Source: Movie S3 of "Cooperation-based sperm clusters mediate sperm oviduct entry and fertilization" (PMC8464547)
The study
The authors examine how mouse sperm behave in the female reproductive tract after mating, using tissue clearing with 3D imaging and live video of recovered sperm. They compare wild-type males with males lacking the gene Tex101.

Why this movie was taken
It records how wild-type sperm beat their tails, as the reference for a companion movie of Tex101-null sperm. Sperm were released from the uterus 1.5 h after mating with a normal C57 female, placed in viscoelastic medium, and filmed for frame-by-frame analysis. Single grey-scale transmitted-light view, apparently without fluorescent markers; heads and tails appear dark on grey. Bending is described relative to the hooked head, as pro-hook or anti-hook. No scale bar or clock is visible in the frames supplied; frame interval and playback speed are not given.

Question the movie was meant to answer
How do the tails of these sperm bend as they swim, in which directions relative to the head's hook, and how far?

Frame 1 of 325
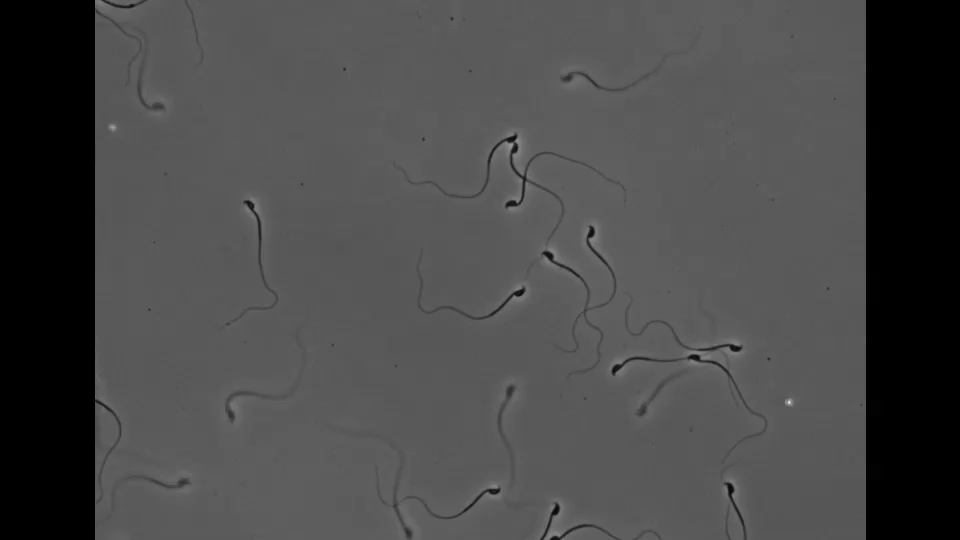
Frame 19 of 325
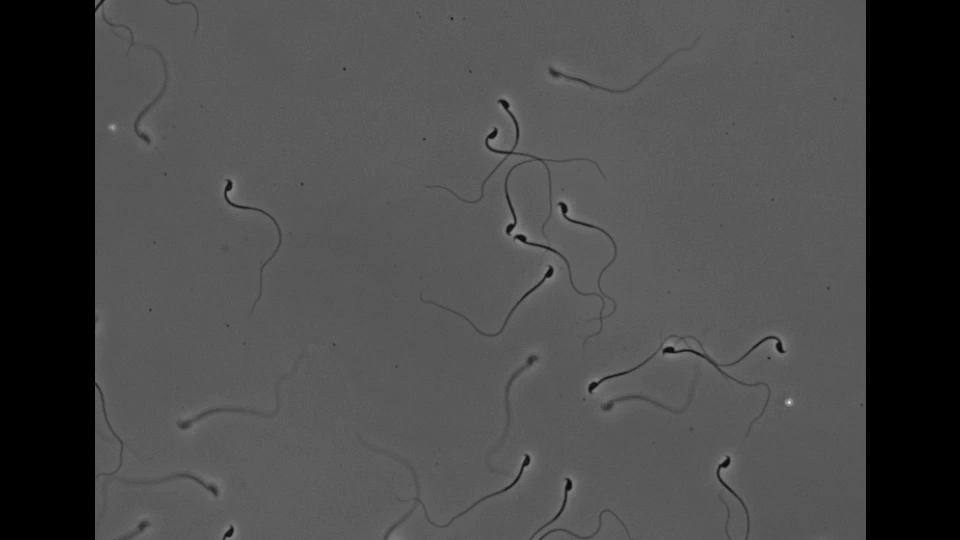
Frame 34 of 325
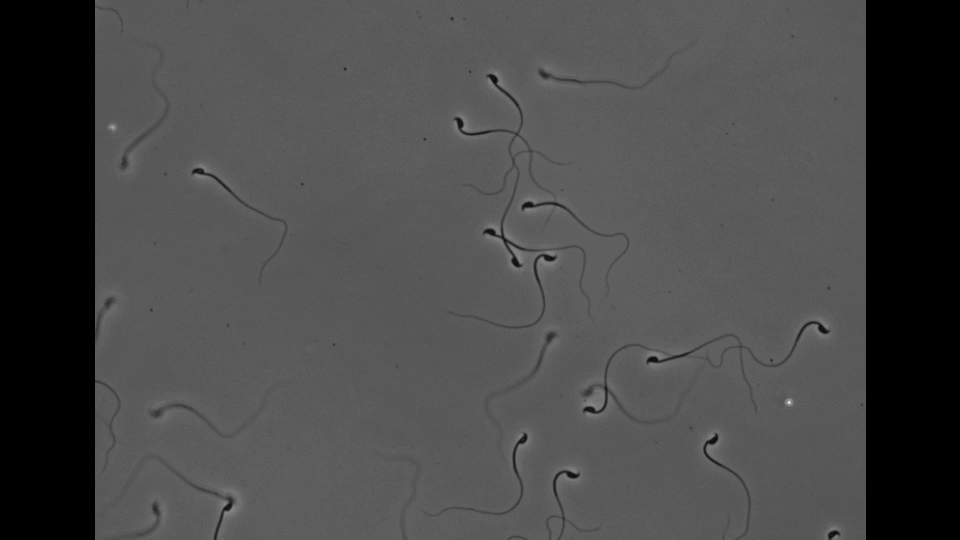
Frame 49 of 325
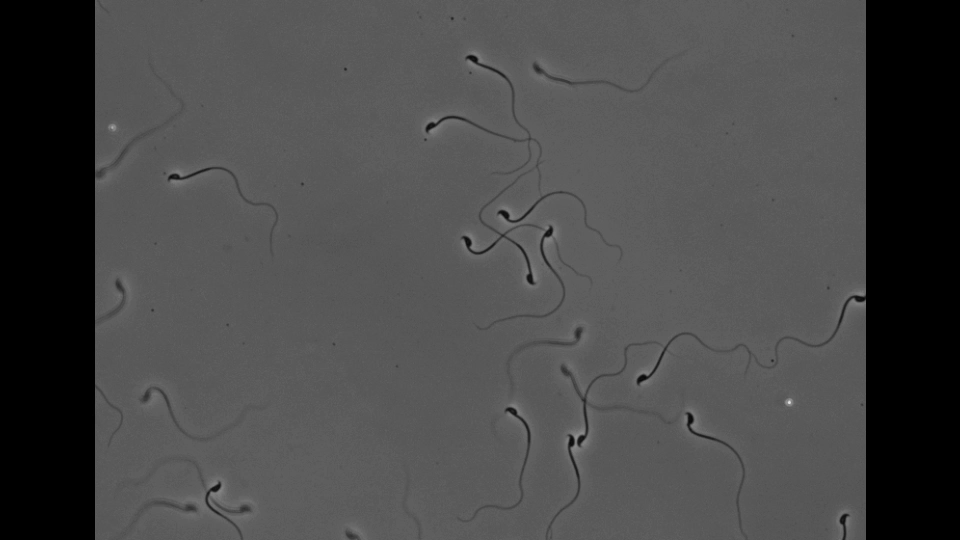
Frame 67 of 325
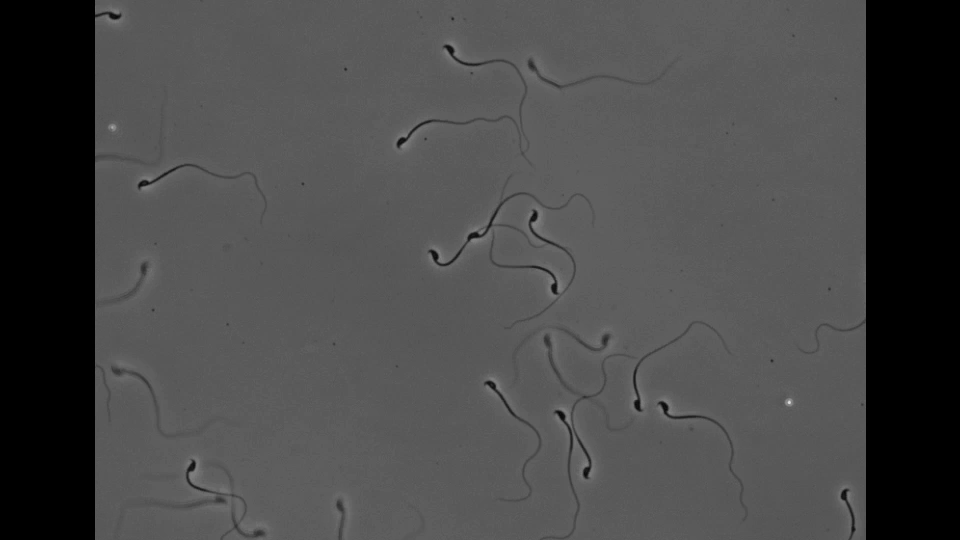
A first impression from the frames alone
The deep bends behind the head are anti-hook, but the tail beyond them and the swimming path curve toward the hook. The frames show that the sharp curl behind the head repeatedly leaves the hook on its outer side (anti-hook), swinging the head clockwise for part of a beat. The same cells still circle anticlockwise, toward the hook, with the longer tail arch hollow on the hook side. Scoring only the proximal bend would therefore predict the wrong turning direction. In other work, anti-hook and pro-hook bends are linked to different calcium sources. That this flagellum carries opposite mean asymmetries in its midpiece and principal piece is my inference. If true, one pro-hook or anti-hook label per cell is too coarse.

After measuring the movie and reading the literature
Sperm tails bend oppositely near and beyond head
In one recording, 17 of 17 well-followed mouse sperm lying on the same side bent on average away from the head's hook just behind the head, toward it along the rest of the tail, and circled toward the hook; the two-part tail shape was already reported in 2021 for tethered mouse sperm, and whether it causes the circling is untested.

What is missing comes first. Cause could not be tested: there is no perturbation, one wild-type movie and one focal plane. Of the two tests the finder asked for, the sign test passes and the rate test does not. In the companion movie neither segment's curvature predicts turning (36-75 px rho 0.00, 48 tracks). The calcium link is untested.

What is seen is clear. I removed repeated file frames (225 of 325 unique), traced flagella, linked cells and read hook side from aligned heads. In 17 of 17 well-tracked cells lying on the same side, mean curvature just behind the head is concave away from the hook, the tail from 36 to 120 pixels is concave toward it, and the cell circles toward the hook. Both signs hold in 15 and 17 of 17 tracks in the two halves of the recording. Some tracks may be one cell that left and came back, so 17 is an upper limit on cells.

The exception is the mirrored cell T14: anti-hook throughout and circling away from its hook. It carries a droplet and looks strongly flexed.

Two corrections to the finder. The reversal is at about 24-27 pixels, whereas the midpiece appears to end at 36-42, so the contrast is neck plus anterior midpiece against the rest. And proximal curvature, though wrong in sign for direction, goes with turning rate as well as mid-tail curvature does (rho 0.56 and 0.55), while the far tail does not significantly (0.25). Path curvature correlates with distal segments (0.69, 0.59) but also with the proximal one (0.55). The segments covary, so steering by the distal tail remains an inference, about even odds. Wall or chirality effects are a serious rival because nearly all cells lie on one side.

In the presumed Tex101-null movie the two-part pattern is in only 13 of 48 tracks; 35 of 48 are pro-hook even at 12-24 pixels, and distal bias is weaker. So the proximal signal is not simply made by the tracing, but one movie per presumed genotype does not establish a genotype effect.

The source paper calls the wild-type beat almost symmetric, yet its neck angles, about 90 versus 149 degrees, show a deeper anti-hook bend. It gives no distal average or path in what I read.

The core idea is in print: tethered mouse sperm have a mean shape anti-hook in the midpiece and pro-hook in the principal piece (PMC8159377). Circling fixed by head side is also published (PMC4354980). What is left as new is small: free-swimming cells and a reversal inside the midpiece.

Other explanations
1) Circling sense set by the wall or 3D chirality rather than by in-plane asymmetry; about 35%. For: 17 of 18 main tracks lie on one side, so hook side and screen direction are confounded; mirrored T14 still turns anticlockwise; companion tracks turn anticlockwise in 44 of 48 although their curvature does not predict rate. Against: T14's distal curvature matches its turn; mirrored T69 in the companion movie turns clockwise, toward its hook, with pro-hook distal curvature (46 frames); published reversal of circling with head side.
2) A geometric kink at the head-tail joint produces the proximal signal; about 8% as the whole cause. Against: it persists at 12-24 px in 17 of 17; the same tracing gives +4.0 there in the companion movie; it oscillates with the beat. For: the 6-12 px value includes the joint, so its size is uncertain.
3) Repeated frames or tracing errors at crossings; about 3%. Against: duplicates removed, crossings masked, both halves agree.
4) Projection of a partly non-planar beat distorts 2D curvature. Cannot be tested in a single focal plane; not excluded.

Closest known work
PMC8159377 (opened, passages; eLife 2021): the nearest. Time-averaged shape of tethered WT and Crisp2-KO mouse sperm is concave anti-hook in the midpiece and pro-hook in the principal piece for most samples (five per genotype), and the bias is said not to be uniform along the flagellum; it cites Woolley 2003 for the neck bias. Same: the core claim. Differs: tethered cells; no swimming path in the passages read. Left as new: the same shape in free-swimming uterine sperm, and a reversal point inside the midpiece.
PMC4354980 (opened, passages; BMC Biol 2014): non-rolling mouse sperm circle in a direction fixed by head side in more than 50 cells, path dictated by waveform asymmetry. Same: circling tied to head side. Differs: no curvature signed by hook and segment in the passages read.
PMC9502204 (opened, passages): repeats left-cheek clockwise and right-cheek anticlockwise.
PMC5680276 (not opened; search abstract): human sperm steering, average curvature versus second harmonic.

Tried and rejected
First tracer too slow, replaced. Autocorrelation beat period was 7-10 file frames in most tracks with some at or near double; not used, as the true frame interval is unknown. Tail-axis turning was unstable in edge-cut tracks (T15, T17, T19), so head path was used. Rank partial correlations did not separate proximal from distal contributions. The same curvature-turning correlations in MOESM5 found nothing. The single-frame proximal anti-hook extreme was deeper in the main movie than in MOESM5 (5th percentile -72 versus -64), opposite in direction to the paper's neck angles, although the pro-hook extreme agreed (95th percentile 32 versus 47); the measures differ, so this was not pursued. Dense movies MOESM6 and MOESM7 were not traced.

